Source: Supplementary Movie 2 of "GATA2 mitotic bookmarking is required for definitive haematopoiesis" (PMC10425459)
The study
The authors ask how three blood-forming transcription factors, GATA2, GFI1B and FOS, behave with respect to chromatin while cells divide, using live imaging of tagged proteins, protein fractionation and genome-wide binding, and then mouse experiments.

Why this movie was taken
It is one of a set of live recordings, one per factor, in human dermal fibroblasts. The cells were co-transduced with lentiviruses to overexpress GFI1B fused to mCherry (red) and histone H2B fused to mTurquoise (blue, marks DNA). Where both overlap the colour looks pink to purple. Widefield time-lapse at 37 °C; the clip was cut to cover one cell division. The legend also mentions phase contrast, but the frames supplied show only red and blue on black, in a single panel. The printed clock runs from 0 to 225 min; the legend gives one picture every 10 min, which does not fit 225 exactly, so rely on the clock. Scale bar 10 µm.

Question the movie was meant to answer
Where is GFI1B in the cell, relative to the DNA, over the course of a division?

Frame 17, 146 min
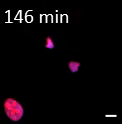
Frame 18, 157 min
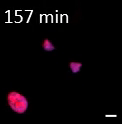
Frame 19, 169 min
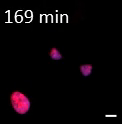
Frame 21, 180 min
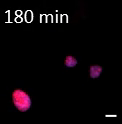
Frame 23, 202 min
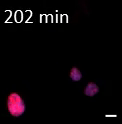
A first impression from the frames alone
Daughter separation holds at two plateaus (about 31 then 20 µm) while the pair's axis turns one way, reverses near 180 min and then speeds up. Seen, as estimates from nuclear centres: separation is about 31 µm at 146, 157 and 169 min, about 24 µm at 180 min, then 20-21 µm from 191 to 225 min. The pair axis turns by roughly 20 degrees in one sense from 146 to 180 min, then by about 75 degrees in the opposite sense by 225 min, with larger steps each interval (about 6, 17, 24 and 28 degrees). The notes describe a constant distance and a 50-degree swing, but not the two plateaus, the reversal or the acceleration. Inference: a tether such as a midbody bridge or adhesive contact could set the length and shorten once between 169 and 191 min. Independent crawling can give constant distance by chance, but two plateaus during continued movement make a mechanical link worth testing. Stage drift cannot change the relative vector between the sisters.

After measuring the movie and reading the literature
Sister fibroblasts part, re-approach and swing around
In one dividing human skin fibroblast the two daughter nuclei move about 31 µm apart, come back to about 20 µm and swing around each other; whether a link between the cells sets those distances was not tested and cannot be told from this film, and ordinary crawling after division is the simplest reading.

When a fibroblast divides, its daughters spread and crawl apart while a thin cytokinetic bridge still joins them. Does the motion of the two daughters here reveal that bridge, or another link, setting their distance? The decisive tests, following the bridge in phase contrast or cutting it, cannot be run on this file. The cause therefore stays untested.

The geometry was reported correctly, for one division. With repeated frames removed, the nuclei lie 30.4, 31.6 and 31.3 µm apart at 146-169 min, 24.3 µm at 180 min and 19.8-21.2 µm from 191 to 225 min. The axis turns 22° one way, then 77° back, in growing steps; fourteen segmentations agree. Drift cannot produce this. The pair shortens because the trailing nucleus catches up while both move the same way. At the end one nucleus stops and its sister walks past.

A bridge was there at the start: Fig. 1c, whose sister distance and angle match this movie's 135-min frame, shows a thin strand. It probably lasted into the first flat stretch, since normal adherent human fibroblasts need 2-3 h to abscise (inference). It cannot be followed in red, because GFI1B has left the cytoplasm. A rope could cap the distance at about 31 µm but would not hold it at 20 µm.

Comparisons cut both ways. Re-approach and axis reversal occur in 3 of 3 fibroblast divisions, but four-point plateaus in only 1 of 3: GATA2 sisters go 28.0, 23.5, 27.9 µm and FOS sisters 14.7, 7.7, 34.8 µm. That speaks against a general fixed length. On the other side, unrelated pairs in this field hold such a plateau in only 1 of 19 windows, and that one involves a clipped, distant neighbour; simulations make the late plateau rare (0.06-0.4%), although the windows were picked afterwards. One of two HEK 293T pairs, C373R, holds 14-15 µm for about half an hour while its axis turns and reverses, as touching cells might. I lowered chance-plus-crawling to 0.55.

Parting, pausing and re-approaching around abscission is known in HeLa. The source paper shows the bridge, but I found nothing in it on sister motion. What is left as new is one unrepeated distance and angle trace. A shared first sense of turning, 3 of 3 in fibroblasts but 4 of 5 overall, is only a lead. The authors' 24 GFI1B, 48 GATA2 and 30 FOS fibroblast divisions, with phase contrast, could settle it.

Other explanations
1. Bridge limits the distance at 146-169 min, then slackens or is cut: about 0.25. For: bridge visible in Fig. 1c at the 135-min stage (1 cell); normal adherent human fibroblasts need 2-3 h for abscission. Against: a rope sets a maximum, so it does not explain 20 µm being held; FOS sisters came back to 7.7 µm and then reached 34.8 µm. Red between the nuclei after 135 min is 0-2 grey levels in most frames, up to about 10 near nuclear edges, but GFI1B has left the cytoplasm, so this says nothing about a bridge.
2. Contact or cell-body exclusion holds about 20 µm late on: about 0.15. For: close range while circling; C373R touching sisters hold 14-15 µm while turning. Against: FOS sisters 7.7 µm; cell edges not visible.
3. Artefact: below 0.03. Drift cannot change the relative vector; repeats removed; 14 segmentations agree.
4. Effect of GFI1B: below 0.03; re-approach also in the 1 GATA2 and 1 FOS division.

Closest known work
Nearest: PMC9730121 (passages opened; review): HeLa daughters stop moving apart about 10 min before abscission, then migrate toward each other; abscission 10-15 min after tension release (Lafaurie-Janvore 2013 as cited). Same: part, pause, re-approach. Left as new: only the two flat stretches and the axis reversal, in one fibroblast division, without a bridge label.
PMC5823655 (passages opened): human fibroblasts; normal abscission 2-3 h, migration can rupture the bridge after suspension. No sister geometry.
PMC5702049 (passages opened): sisters separating or adjacent in gut organoids; epithelial.
PMC2893098 (passages opened): centrioles in cytokinesis; cites tension passed between daughters through the bridge.
PMC7142149 (abstract only): Cep55 dispensable in most mouse divisions.

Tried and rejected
Bridge in amplified red after 135 min: not visible, uninformative. Fixed-length tether: not supported by the drop to 20 µm or by the other 2 fibroblast divisions. FOS sisters by thresholding failed when nuclei touched; replaced by a two-cluster split checked on an overlay. C373R late plateau near 9 µm did not survive 16 segmentation settings (SD up to 3.5 µm); its early 14-15 µm plateau did, so my first statement that no plateau recurs was too broad. Uncorrected mother-neighbour plateau of 0.6 µm became 1.1 µm after fitting the clipped neighbour. Search on doublet rotation gave little of use.

